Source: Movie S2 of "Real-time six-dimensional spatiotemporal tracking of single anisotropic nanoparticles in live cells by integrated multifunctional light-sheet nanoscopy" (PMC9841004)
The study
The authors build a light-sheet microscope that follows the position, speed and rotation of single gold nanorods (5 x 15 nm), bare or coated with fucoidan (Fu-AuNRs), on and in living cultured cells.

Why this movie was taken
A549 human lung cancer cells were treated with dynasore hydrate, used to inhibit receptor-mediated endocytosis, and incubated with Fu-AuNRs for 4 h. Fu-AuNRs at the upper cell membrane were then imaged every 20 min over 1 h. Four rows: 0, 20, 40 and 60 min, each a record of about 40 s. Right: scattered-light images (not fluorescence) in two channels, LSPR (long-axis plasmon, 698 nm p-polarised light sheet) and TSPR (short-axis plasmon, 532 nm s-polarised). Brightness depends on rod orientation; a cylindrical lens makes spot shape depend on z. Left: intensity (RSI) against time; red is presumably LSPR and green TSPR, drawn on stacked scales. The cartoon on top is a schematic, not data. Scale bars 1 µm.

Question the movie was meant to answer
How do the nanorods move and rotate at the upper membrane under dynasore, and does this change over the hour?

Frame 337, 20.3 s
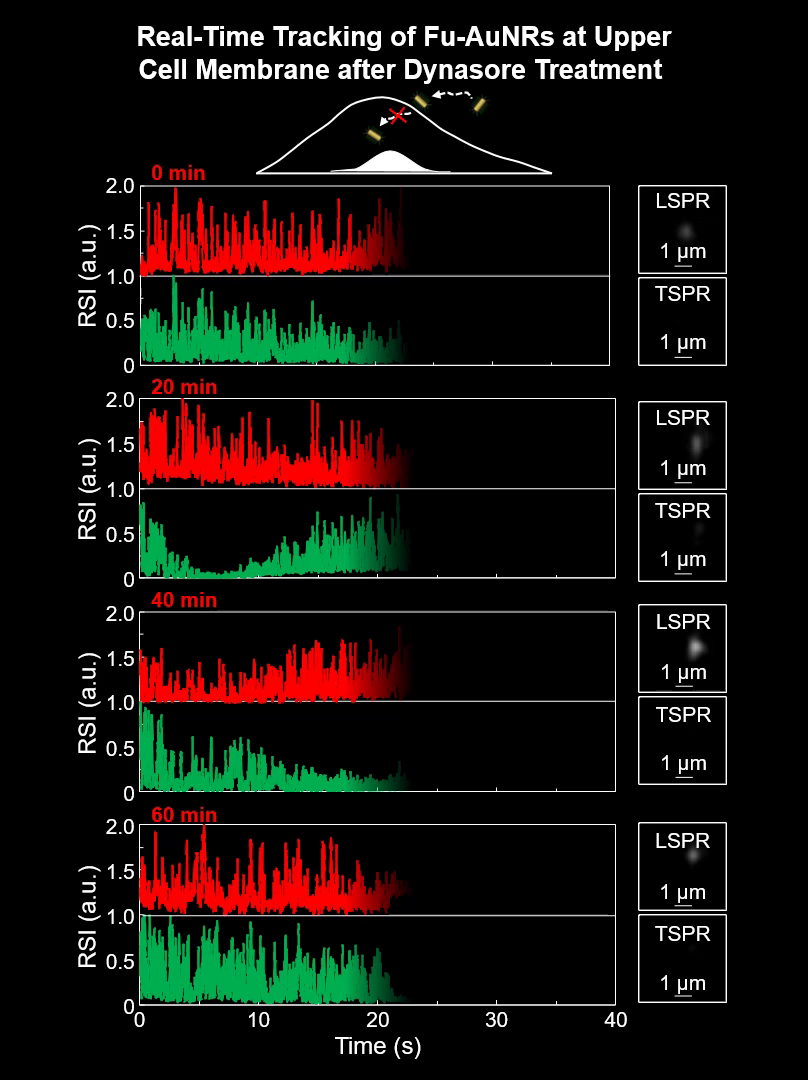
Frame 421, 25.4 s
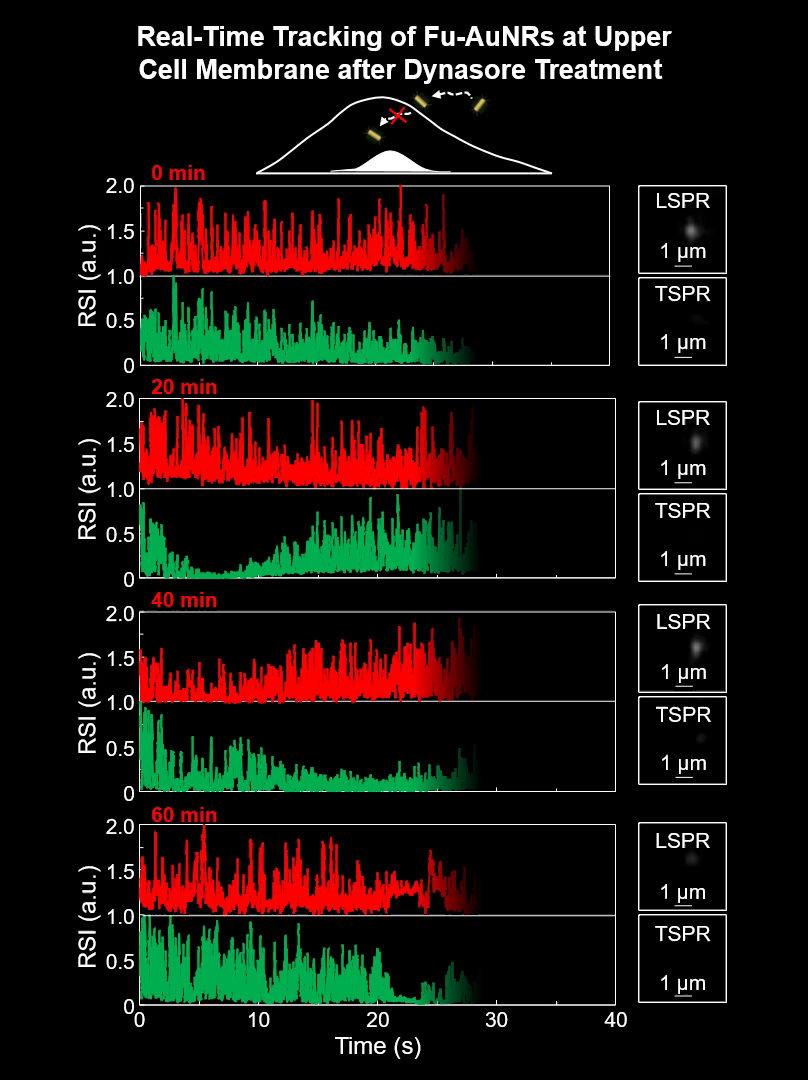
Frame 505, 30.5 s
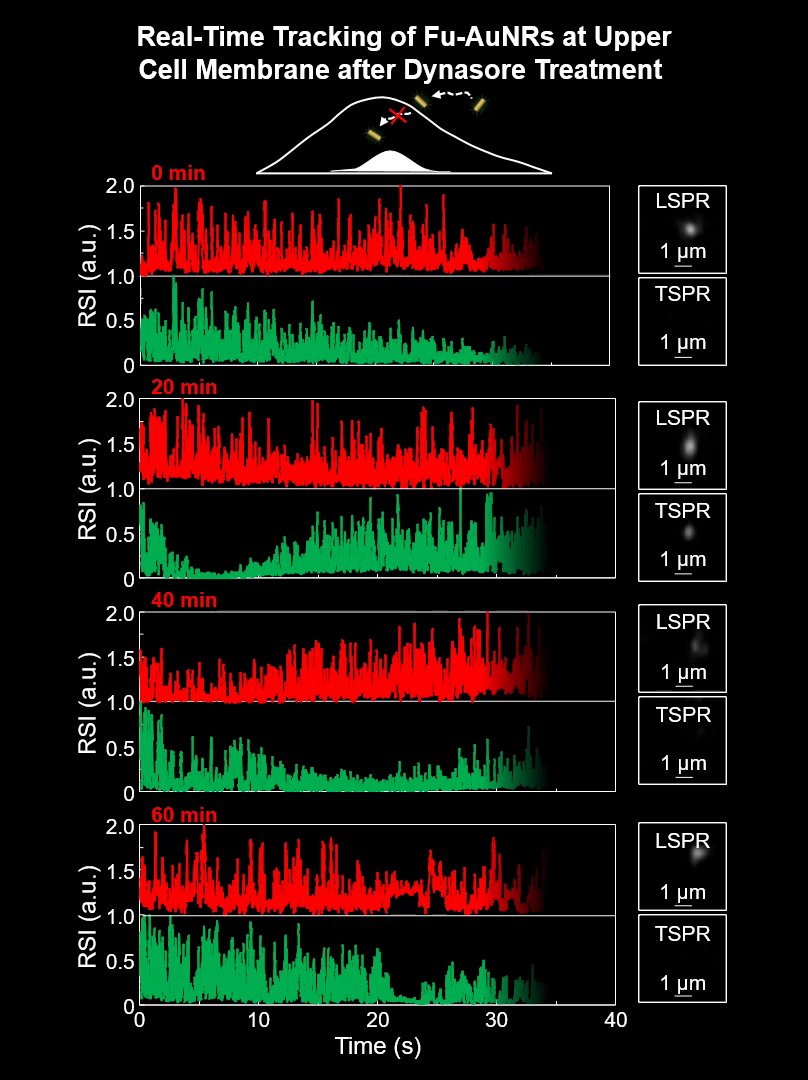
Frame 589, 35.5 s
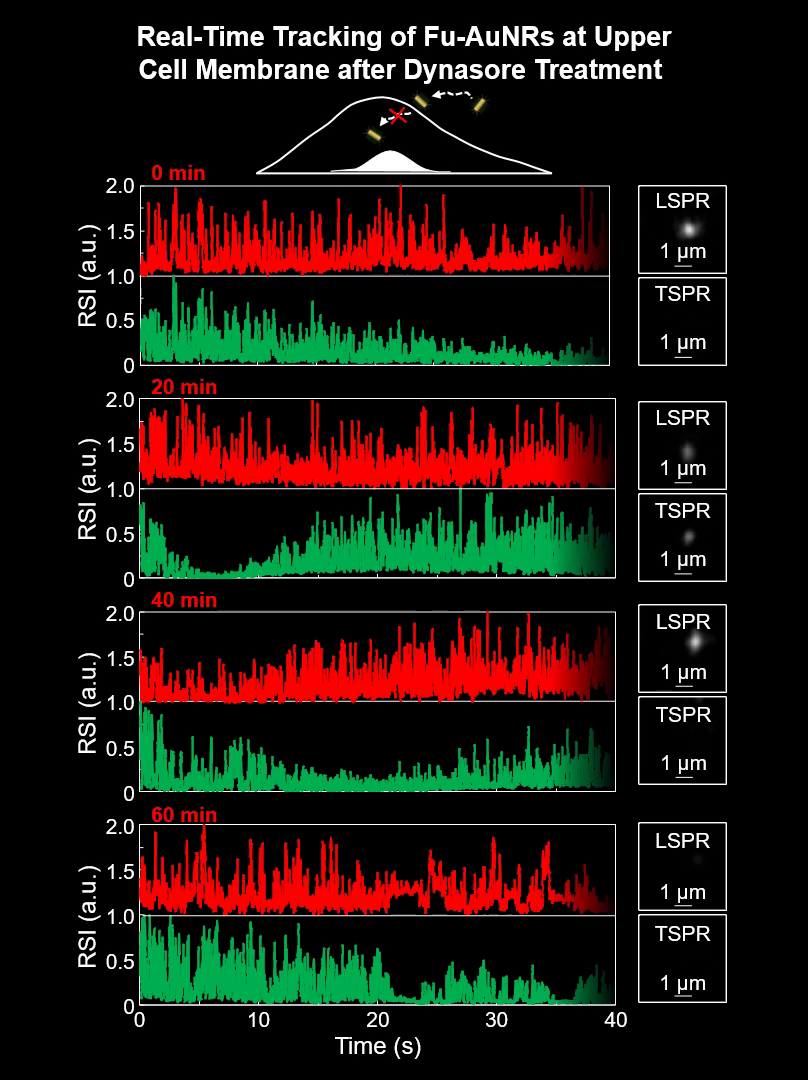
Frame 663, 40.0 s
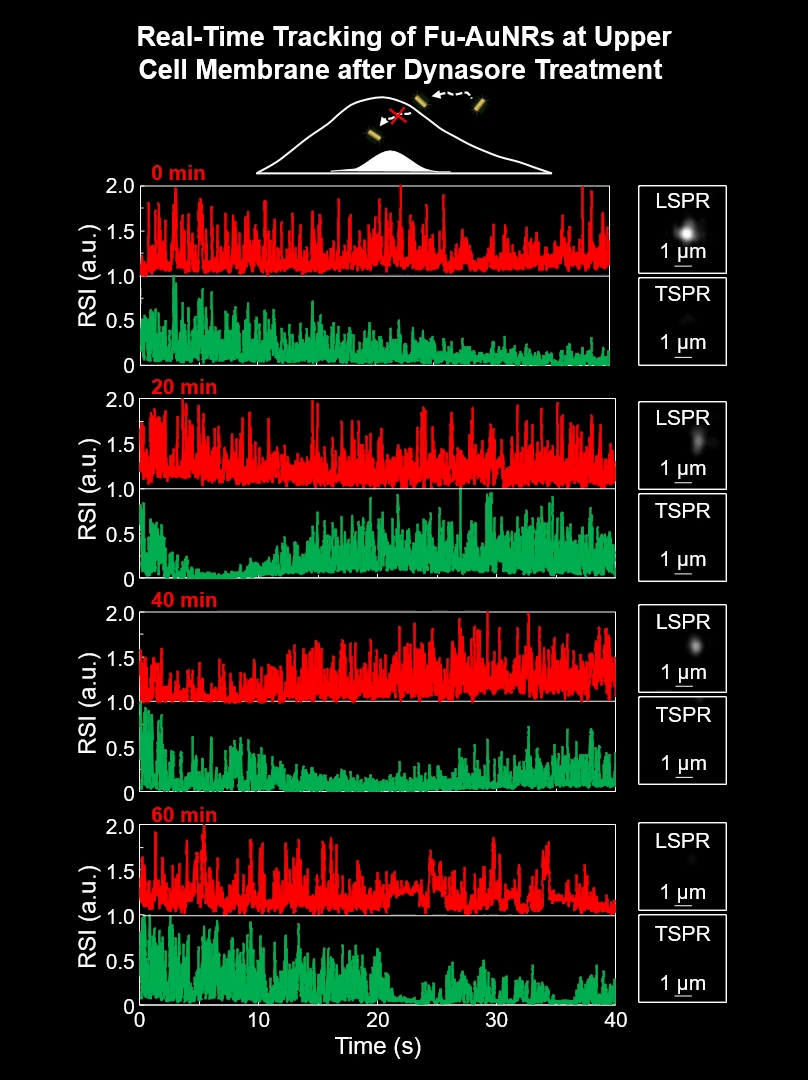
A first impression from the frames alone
The 60 min rod is held twice at one offset site, with steady orientation and little jitter. Seen: long-axis swings collapse to a narrow band (about 1.3, then about 1.2) while short-axis scattering falls almost to zero. Notes 5 and 7 place the spot about 0.3 µm from its usual place both times, with less jitter. No other record shows this. Inference: the rod may be repeatedly captured by one membrane feature, such as a receptor patch, a tight fold or a pit that dynasore keeps from being cut. The held level is intermediate rather than an extreme of the long-axis range, and the two holds are close in level, which suggests a reproducible docking pose. Established: nanorods in other cells fall quiet in clathrin pits (PMC5638882), but for tens of seconds, so brief repeated holds would be a different behaviour. A second, steadier rod or an orientation-dependent shift of the spot could imitate it.

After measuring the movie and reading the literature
A membrane-bound nanorod twice briefly stops tumbling
One gold nanorod stuck on a drug-treated cancer cell stopped flickering twice, for about two seconds each time, as if it had stopped tumbling; the paper plots the second stop without mentioning it, and nothing shows that a special spot on the membrane caught the rod.

First, what could not be tested: nothing labels pits, receptors or actin, no fixed rod calibrates apparent shift with orientation, and there is one rod per record. Why this rod stopped is unknown.

A gold nanorod on a cell normally tumbles, so its scattered light flickers. In 1 of 4 records (60 min) flicker stops twice. At 21.2-23.3 s and for about 2 s from 34.5 s, long-axis light settles into a narrow band with a raised floor while short-axis light almost vanishes. Dimming would lower the floor. None of the four other movies shows this pattern; the attaching-side 60 min row has a related event with both channels high.

The movie misleads on timing: its picture panes run about 9.5% fast, then freeze. After correction, the spot in the two holds lies 0.08 µm apart and about 0.34 µm from its average place in the first 20 s. Brightness and position are steadier than in any hold-free window (0 of 228 and 0 of 240 for brightness variation and step), although part of the smaller step comes from steadier brightness, and 5 of 240 windows are as tightly clustered as hold 2.

Whether the place matters is unresolved. Fitted position follows brightness outside the holds (r -0.82 at 23.6-34.3 s), and hold 1 is indistinguishable from equally bright tumbling frames between the holds (0.05 µm, p 0.42). Against this, hold 2 is borderline distinct (0.095 µm, p 0.05), and both holds lie 0.29 µm from equally bright frames before 20 s. So brightness alone does not explain the offset; a real move or focus change near 20 s is likely. Tilted defocused dipoles can also appear displaced. The holds differ 1.6-fold in brightness, which argues against one exact docking pose.

The paper says rotation continued without apparent loss. Yet Fig. S15d, 60 min, plots about 2.2 s of flat angles, and this curve fits the movie at hold 2 (r 0.86; best elsewhere 0.55 in this record, 0.63 in other rows). The second hold was plotted but unremarked. The first, and the repetition, were not found in what I read.

The nearest opened work reports quiet periods of tens of seconds in clathrin pits before uptake. What is left as new is two stops of about 2 s in one rod under dynasore, with tumbling in between. The best reading is brief losses of rotational freedom (about 60%). Capture by one stalled pit, fold or receptor patch is inference (about 20% for a shared site). A visiting second scatterer and sub-exposure tumbling remain open. Raw two-channel data from many rods, with and without dynasore and with labelled pits, would decide it.

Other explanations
Likelihoods below are my judgement.
1. Orientation- or focus-dependent apparent shift (about 50% as a main part of the offset; compatible with real holds). For: y follows brightness; spot shape changes; tilted defocused dipoles can appear shifted by about 100 nm. Against: 0.29 µm remains at matched brightness before 20 s; brightness link is absent within hold 2 and over the whole 20 and 40 min rows. Fig. S4 calibrates spot width against z, not lateral shift, so this is untested.
2. Second scatterer (about 15%). For: three patterns fit 92% of image power after 20 s, one at (59.8, 33.2) dominating both holds. Against: the trace floor returns to about 0.01 between holds, so it would have to come and go. Fit is not unique.
3. Tumbling faster than the 10 ms exposure (about 10%). For: intermediate steady long-axis level. Against: short-axis should then also be intermediate, yet is near zero unless the 532 nm signal is lost separately.
4. Drift or dimming alone (under 5% for trace holds). It lowers a floor; here the floor rises. The 20 min row shows short-axis fading at 5-9 s while long-axis still flickers.
5. Movie editing (under 3%). Hold frames differ; the frozen tail starts later.

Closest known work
NEAREST OPENED: PMC5638882. Nanorods, >100 internalised cases: active rotation, quiet period of several tens of seconds in clathrin pits, then active rotation. Same: reversible loss of rotation. Differs: about ten times longer, clathrin labelled, ends in internalisation, no dynasore in the passages read.
PMC9841004 (source, opened): untreated quiet periods of about 11-48 s; one dynasore hold plotted in S15d.
LEFT AS NEW: that such a loss occurs twice in one record, about 2 s each, under dynasore, with tumbling in between; one rod only.
PMC8815875 (opened): false lateral shifts of tilted dipoles.
PMC4396812 (opened): dynasore also alters cholesterol and rafts.
PMC4648588 (abstract only): EGFR alternates between free, confined and immobile states; no orientation.
PMC12597221, PMC6226389 (openings only): transient confinement; no orientation.

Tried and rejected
- Nominal movie time for images: rejected, panes run 1.095 times fast.
- S15d as hold 1: rejected, r 0.27 near 20 s against 0.86 at hold 2.
- A site used only in holds: not supported for hold 1 (p 0.42); unresolved for hold 2 (p 0.05). My first draft applied the hold 1 result to both.
- Brightness as full cause of the offset: rejected for frames before 20 s (0.29 µm remains).
- Second scatterer by decomposition: inconclusive.
- 'No other record shows this': true for this movie's rows; a related, different event occurs in the attaching-side 60 min row.
- Link to time under dynasore: not testable, one record per time point.
- Limits: 'R' of the LSPR label hides the spot's upper edge (masked); traces are plotted pixels; S15d digitised by eye; 16 and 12 hold frames, serially correlated.

